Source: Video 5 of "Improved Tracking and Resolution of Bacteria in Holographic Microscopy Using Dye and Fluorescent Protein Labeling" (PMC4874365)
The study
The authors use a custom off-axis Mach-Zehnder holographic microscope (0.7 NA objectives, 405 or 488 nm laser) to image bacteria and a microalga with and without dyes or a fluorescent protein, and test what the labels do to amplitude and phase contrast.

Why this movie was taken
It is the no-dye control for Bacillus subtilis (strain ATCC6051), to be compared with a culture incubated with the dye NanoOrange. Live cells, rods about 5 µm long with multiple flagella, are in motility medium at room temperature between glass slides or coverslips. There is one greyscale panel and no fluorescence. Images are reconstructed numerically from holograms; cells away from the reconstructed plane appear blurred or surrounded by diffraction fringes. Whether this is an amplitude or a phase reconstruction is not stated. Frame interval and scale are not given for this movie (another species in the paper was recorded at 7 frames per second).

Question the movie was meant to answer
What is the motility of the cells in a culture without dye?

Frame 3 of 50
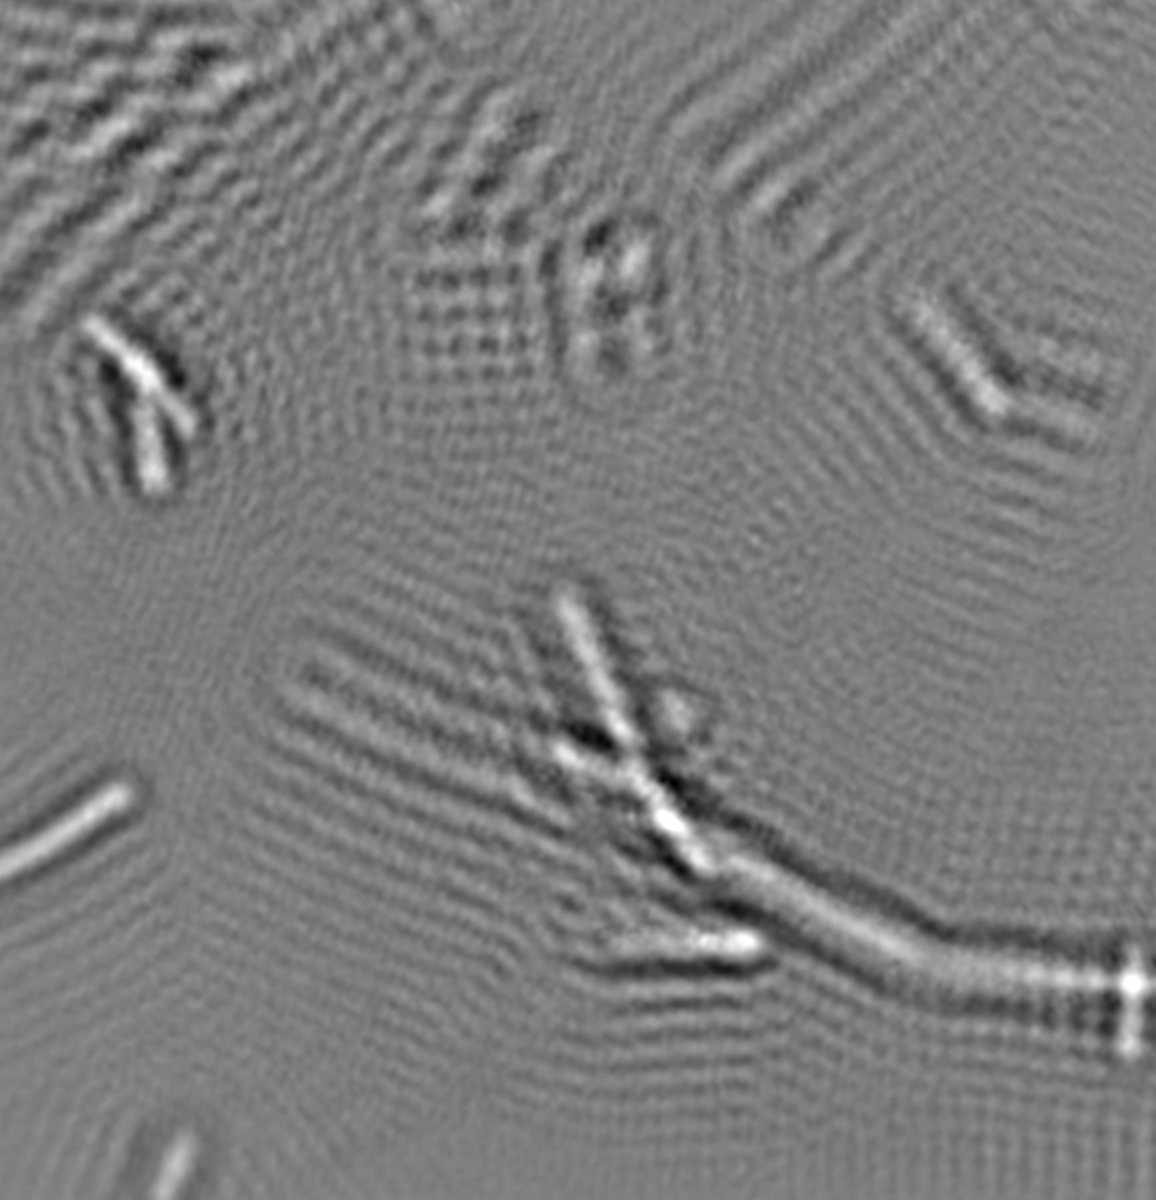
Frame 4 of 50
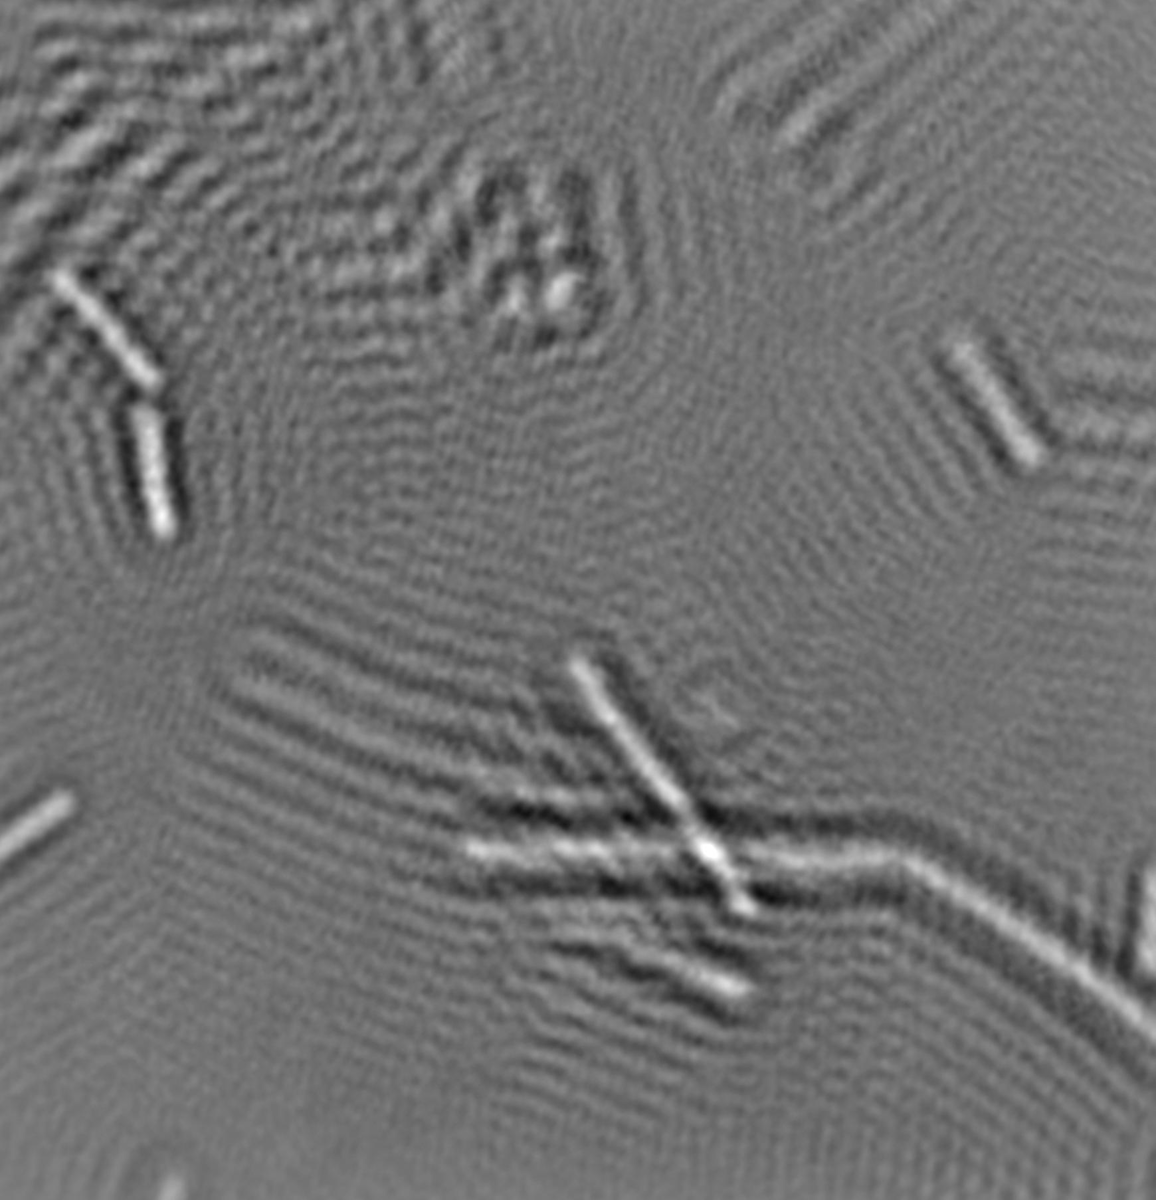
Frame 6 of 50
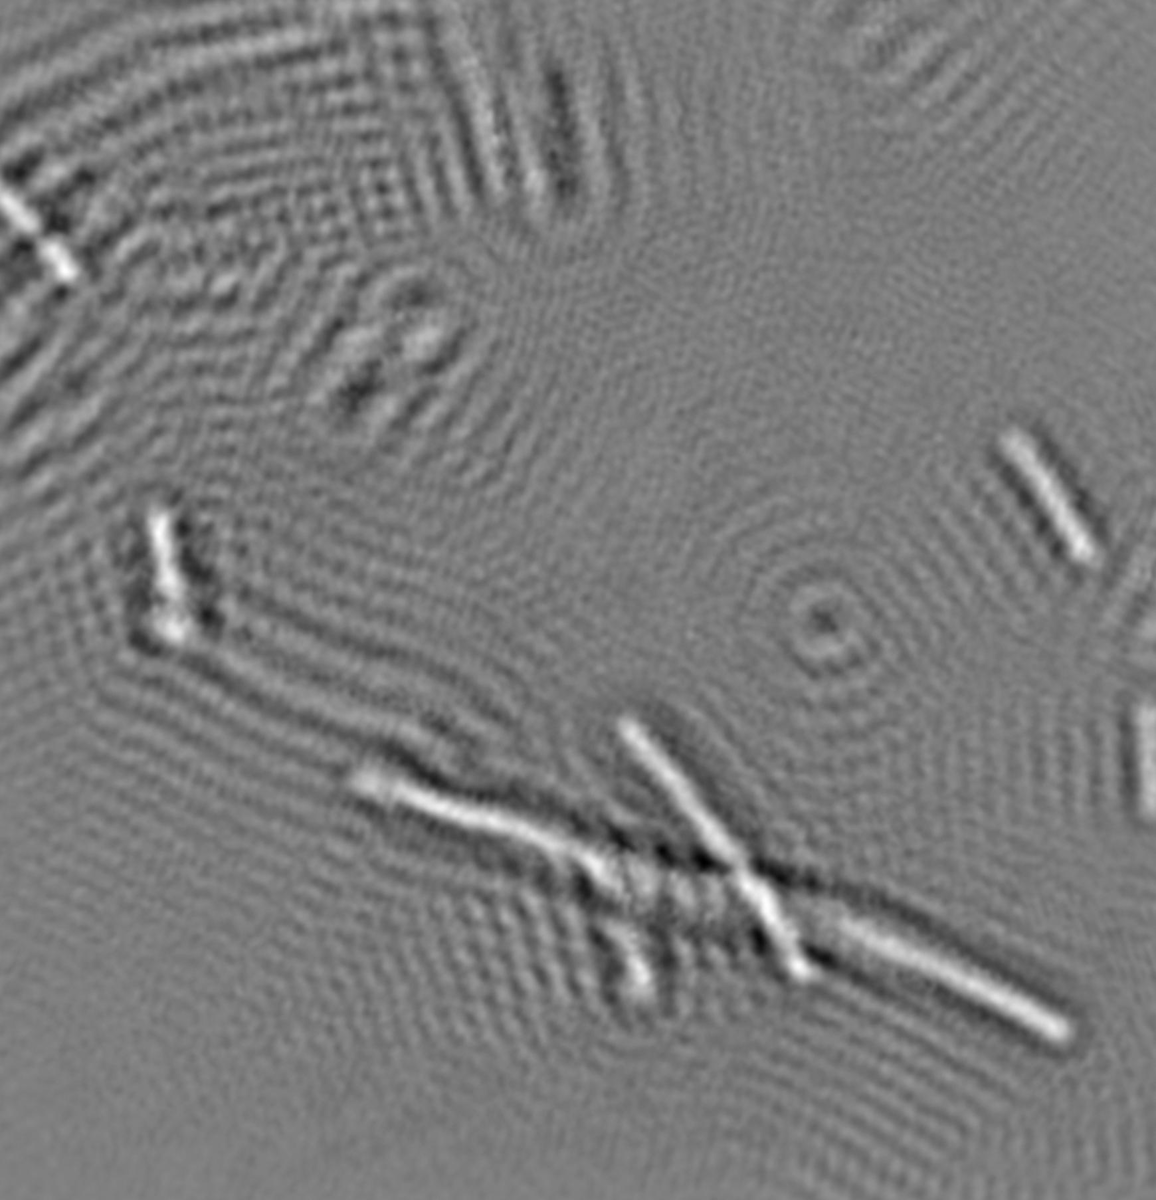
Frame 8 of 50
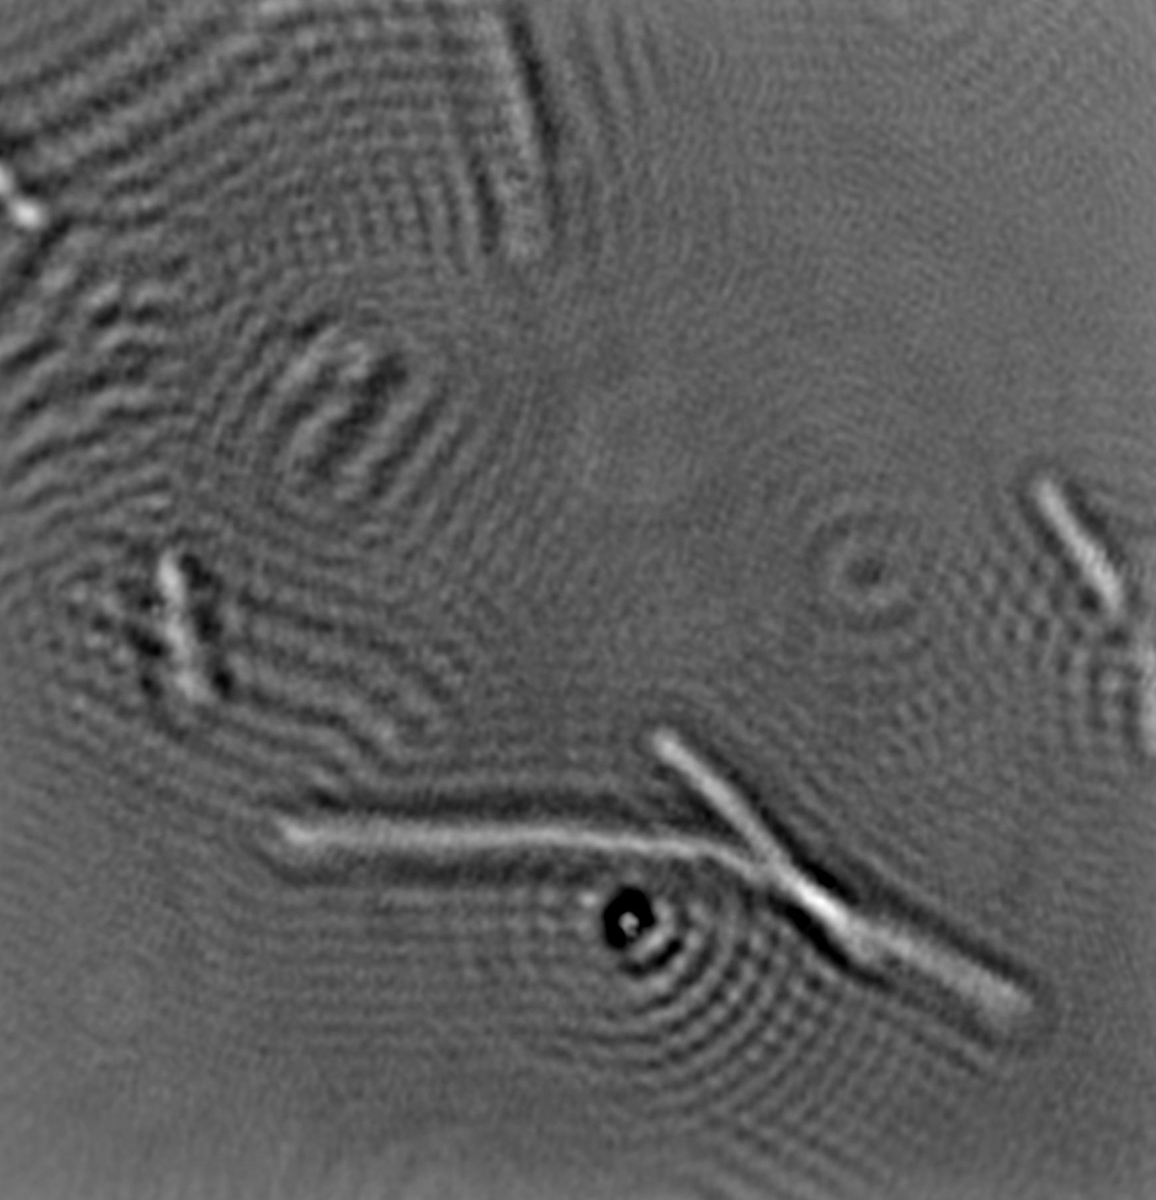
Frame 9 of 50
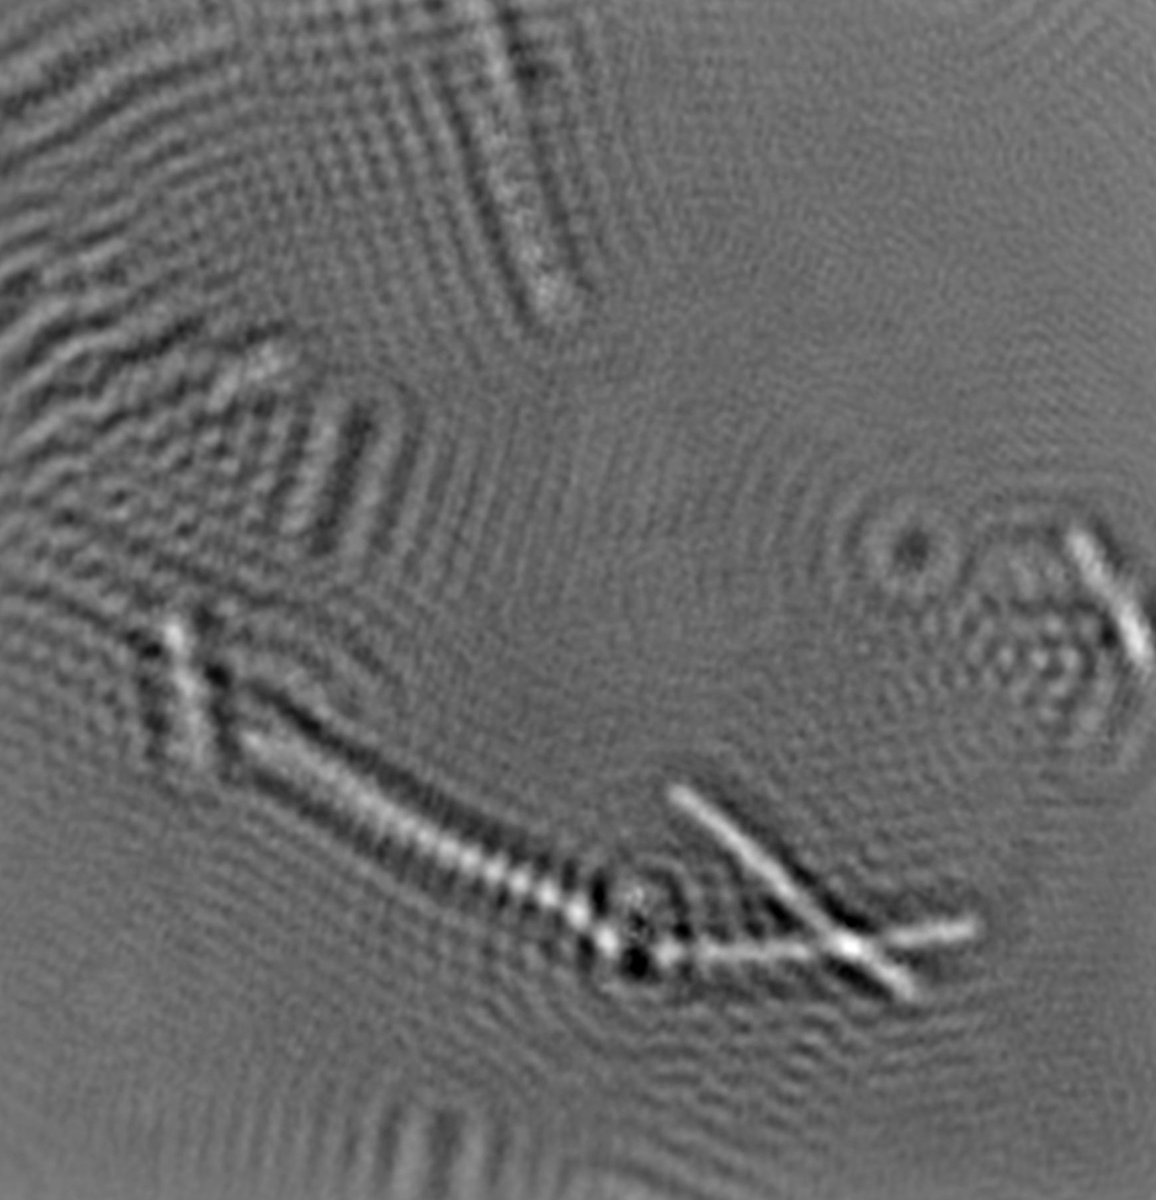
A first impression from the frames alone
The long swimmer's kink follows a regular repeating sequence, so its body roll may be steady and partly measurable. Seen: over the distinct images the bend side reads roughly: 3 one way, 4 other, 5 one way, 6 nearly straight, 8 other, 9 one way, 10 other, 11 nearly straight, 13 one way, 14 other, 16 one way, 17 nearly straight, 19 other, 20 one way, 21 other, 23 nearly straight. Near-straight views therefore recur about every fourth image, and the side pattern inverts each time. Inference: a rigid bend turned by about 3/8 of a revolution per distinct image (equally 5/8, or either plus whole turns) gives exactly this sequence. This goes beyond my summary, which called the roll too coarsely sampled to use: the absolute rate is aliased, but the remainder looks constant for about two full cycles. Irregular flexing would not easily do this, although a strictly periodic flexural wave could. If this film shared the 7 per second recording rate of another species, which is not stated, the two lowest options would be about 2.6 or 4.4 turns per second. It matters because body roll reports flagellar torque balance, which is rarely read from an unlabelled long body.

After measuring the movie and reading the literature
One kinked swimming bacterium rolls at steady steps
One long, kinked Bacillus subtilis body swimming across the field appears to roll about its long axis by the same remainder, about three eighths (or equally five eighths) of a turn, from each recorded image to the next, because its bend swings regularly from side to side and also, a quarter cycle out of step, changes focus.

A swimming peritrichous bacterium must spin its body against its flagella. A straight rod hides that spin; a bent one displays it. In this no-dye Bacillus subtilis movie the longest body carries one kink and crosses the field leftwards. The first reader saw the bend side follow a repeating order and proposed steady roll. Everything below concerns that one body.

Three deciding tests could not be run: refocusing the holograms, signed depth, and fast imaging. So 3/8 versus 5/8 of a turn, whole turns, handedness and absolute rate stay open.

The order is there. Thirteen of fifty frames are exact repeats, so I counted distinct images. Kink angles swing between about +33 and -37 degrees, weakest at frames 6, 11 and 17. One sinusoid at 0.372 cycle per image explains 97 per cent of the variance over 15 images; none of 2000 shuffles does as well. The rear arm over 20 images gives 0.375, R2 0.96, and its first half predicts its second with correlation 0.94. The kink alone predicts less well: its last point has the right sign but the wrong size. File numbering fits worse, which suggests that the repeats are padding.

Flat bending would look the same from above. Roll also requires the kink to leave focus a quarter cycle out of step. With phase taken from in-plane angle only, core width at the kink minus the ends follows that term (p 0.0004), with the predicted sign in 16 of 18 images, and it survives dropping images crossed by another rod (n 11, p 0.003). In the smallest subsets it weakens (n 6, p 0.08). I infer rotation in three dimensions. A precessing soft joint would look alike and is not excluded; the flagellar cause is also inferred.

Controls are mixed. An immotile dyed cell keeps its 26 degree bend within 2 degrees. A second long body here reverses its bow suggestively; a third shows nothing. A motile bent cell in Video 7 reverses its bow but holds no constant step over 15 images (p 0.34). I therefore claim a steady step for one body of three, not for the species.

The source paper says only that motility was normal; its Figures 5 and 6 are stills. The phenomenon is in print: long curved Enterobacter cells that seem to undulate swim by rigid-body rotation, with rates for 359 cells. What remains new is the species, the sharp kink and the constant aliased step. The practical lesson is that apparent flexing in slow movies of long bacteria may be roll.

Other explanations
1. Planar periodic flexing (standing or travelling wave), about 4%. For: gives the same in-plane sinusoid. Against: predicts no quarter-cycle change in sharpness, but that is found (sine p 0.0004; p 0.003 without crossed images). It is not excluded in the smallest subset (n 6, p 0.08).
2. Circular out-of-plane bending, or a soft joint precessing without material roll, about 6%. For: same projection and focus; no test here separates it. Against: stiff wall (established), and rigid-body rotation shown in long Enterobacter (PMC9241836).
3. Irregular flexing or chance alternation, about 1%. Against: 0 of 2000 shuffles, 0 of 2000 sign-kept shuffles, held-out prediction.
4. Artefact of repeats, fringes or crossing rods, about 1%. Against: repeats identified and removing them improves the fit; the immotile bent cell is steady; the depth result survives dropping crossed images.

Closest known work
Nearest: PMC9241836 (opened). Elongated, curved Enterobacter SM1_HS2B cells look snakelike but swim by rigid-body rotation, shown with 3D contours using pixel intensity as depth; rotation rate against length for 359 cells, falling steeply with length, and torque estimated. Same: long bent flagellated body, apparent undulation, rigid roll. Left as new: only another species (B. subtilis), one sharp kink, and a constant aliased phase step in one body; no absolute rate or torque.
PMC7940165 (opened): simulated B. subtilis-like 6.2 um cells precess at a wobbling frequency; no kinked 26 um body and no experiment.
PMC10866024 (not opened, search text): review stating that cell bodies counter-rotate.
PMC7617974 (not opened, search text): steady 1-2 Hz roll in Chlamydomonas, a different mechanism.

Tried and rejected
Timing by file frame number: worse fit. Frames 1, 2 and 23: body partly outside the field, angles not trusted; the result holds with them included. Signed depth or handedness from single-plane images: only unsigned core width was available. Generalising to other long bodies: second body suggestive only, third negative. Video 7 as a repeat: bow reverses, but no constant step over 15 clean images; an early-window fit was chosen afterwards and is not counted; the first analysis included edge-clipped points. Kink extrapolation from its first half: right sign but wrong size at frame 21.

